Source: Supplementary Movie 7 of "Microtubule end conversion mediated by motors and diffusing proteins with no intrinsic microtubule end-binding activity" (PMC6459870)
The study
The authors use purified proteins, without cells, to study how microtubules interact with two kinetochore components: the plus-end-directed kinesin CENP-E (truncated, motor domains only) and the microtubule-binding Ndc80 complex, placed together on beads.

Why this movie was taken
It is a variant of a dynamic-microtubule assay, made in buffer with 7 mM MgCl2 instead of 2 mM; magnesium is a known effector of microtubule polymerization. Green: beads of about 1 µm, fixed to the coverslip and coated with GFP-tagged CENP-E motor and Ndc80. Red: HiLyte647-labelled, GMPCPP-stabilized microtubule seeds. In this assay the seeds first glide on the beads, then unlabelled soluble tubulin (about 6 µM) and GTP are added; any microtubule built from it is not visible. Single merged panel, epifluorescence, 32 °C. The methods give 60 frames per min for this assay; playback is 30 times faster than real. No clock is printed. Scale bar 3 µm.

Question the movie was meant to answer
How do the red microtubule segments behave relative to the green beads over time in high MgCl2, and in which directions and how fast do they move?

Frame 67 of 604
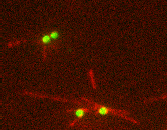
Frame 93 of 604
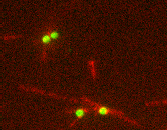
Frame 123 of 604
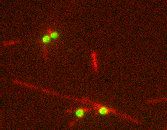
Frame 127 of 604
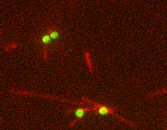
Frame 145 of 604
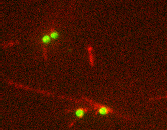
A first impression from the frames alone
One attachment survives two full growth and shortening cycles at very fast shrinkage. Seen: the seed moves out to a gap of about 10 µm, returns directly, moves out again to nearly 6 µm, returns again and stays. Labelled length is unchanged and the brighter tip faces outward throughout. Returns run at about 45-50 and 40-45 µm per minute, with no visible slowing before contact. Inference: the bead follows a depolymerizing plus end all the way to the GMPCPP seed, twice, and the end stays competent for growth after at least the first return. In other work magnesium speeds disassembly, so this is a demanding test of the CENP-E plus Ndc80 grip.

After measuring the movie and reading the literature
Bead keeps one microtubule through two fast shortenings
In high magnesium, one labelled microtubule seed twice moved slowly away from a protein-coated bead and was twice drawn straight back at about 46 µm per minute, setting out again after the first return, most likely because the bead stayed on a growing and shrinking microtubule end.

The decisive tests cannot be run here: the polymer in the gap is unlabelled, and there is no 7 mM control with free ends, Ndc80 alone or CENP-E alone. What can be tested is the motion of one seed.

That motion is as the first reader described. The seed moves out at 2.2 µm/min until its near end is 10.5 µm from the bead centre, returns at 46 µm/min, moves out at 1.4 µm/min to 6.6 µm, and returns at 40-49 µm/min. Return 1 is straight in time, with even steps to contact; return 2 has too few points to judge. In 2 of 2 returns the outer end reaches the starting distance, the labelled length is kept and the bright point stays mostly outward. Regrowth is clear after 1 of 2; the movie ends soon after the second.

The best reading is the authors' own: tubulin adds at the bead-held plus end, and when it falls apart the bead stays on it down to the stable seed. The motor cannot pull a seed back, and a free seed would not return twice to the same place. Movie 6 repeats it, with three returns by two seeds. Unbroken contact is inferred from 2 s samples. The seed swings 20-25° during both returns while four neighbours move 3° or less, so its contact with the bead changes. Slow gliding may add to the first outward run, because Ndc80 slows gliding into the same speed range, but not to the second, which starts from the bare seed.

The phenomenon is in the paper: Fig. 4c has three cycles on one bead, Fig. 4f about 55% regrowth, Supp. Fig. 6a rates by cycle. At 7 mM it plots growth only. The 46 µm/min exceeds the coupled mean of 18.3, but another assay in the paper gives about 34 coupled and 42 free, and Movie 6 returns are about 40, 21 and 35. Two returns against three do not show a magnesium effect, though magnesium is known to speed disassembly from 23 to 72 µm/min between 1 and 20 mM (PMC9799970).

Two attachments elsewhere in the field vanish, so survival is not general. The seed also grows faster than the published 7 mM mean of about 1.2 and may be untypical. 'A demanding test of grip' is wider than one seed with two nearly unloaded returns can carry. What remains is a small addition: a shortening speed and a survival count at 7 mM that the authors' recordings could supply in numbers.

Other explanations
(1) Detachment and chance recapture, about 3%. Against: straight path, same baseline and polarity, twice. Untethered seeds here show up for a frame or so and go (frames 253, 503).
(2) Partial loss of end grip during return, with a loose or lateral contact, about 7%. For: the swing in both returns, also visible in Movie 6 (frames 283, 401). Not excluded at 2 s.
(3) Slow gliding of a seed with an already grown unlabelled extension makes part of the outward motion, about 10% for cycle 1. My earlier speed argument against it was wrong: on dense Ndc80 coatings gliding falls to about 0.5-3 µm/min (Fig. 1c), overlapping 1.4-2.2. Cycle 2 starts from the bare-seed baseline, so 6 µm of new polymer must have grown; this rival is weak there (2%). It cannot make the returns.
(4) Wall diffusion, under 1%: radial scatter in growth is 0.15 µm, unlike the EB1 beads in Fig. 7.
(5) Wrong frame interval or different tubulin, about 10%. Movie 6 gives 0.5-0.9 µm/min away against 0.67 published, so one frame per second fits; Movie 7 lies between the published 6.3 and 25.2 µM means.
(6) Flow or stage motion: excluded (fixed beads; four neighbours unmoved).
Rivals 3 and 5 can hold together with the best reading, so the figures need not add to 100%.

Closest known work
Nearest: PMC6459870, the source paper (opened): same assay, same repeated cycles at standard Mg. Left as new: one seed's shortening speed (about 46 µm/min) and two survived returns at 7 mM, which the paper shows in the movie but does not plot.
PMC9799970 (opened): Mg raises bovine disassembly from 380 to 1200 nm/s (23 to 72 µm/min) between 1 and 20 mM, which brackets 46. No cycling Ndc80/CENP-E coupling in the passages read.
PMC5940359 (opened): trivalent-NDC80 beads track shortening ends; one follows regrowth after a rescue and detaches in the second shortening. No CENP-E.
PMC12407084 (opened): sliding friction of single Ndc80; not this event.
PMC6022761: search abstract only. PMC6040660 could not be opened.

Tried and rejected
Against a general claim: in the same field the lower seed of the upper bead disappears between frames 403 and 405 and the long left bundle is gone by about frame 493 (loss or leaving focus cannot be told apart); the right-hand microtubule also changes or drops near frame 420. The upper-left seed seems to come back at frames 459-479 and move out again, but it had left the field, so identity is unproven. Their return speeds were too blurred to measure.
Dropped: my claim that outward speed is far below gliding (Fig. 1c contradicts it on dense coatings); the swing as something special to high Mg (it is seen in Movie 6 too).
Drift, repeated frames, flow: none found. Polymer signal in the gap: none, as expected. Length jumps in the rod fit at frames 301-400 and 563-603 are merging with other red signal, and single short fits at 401-549 are tracker errors.

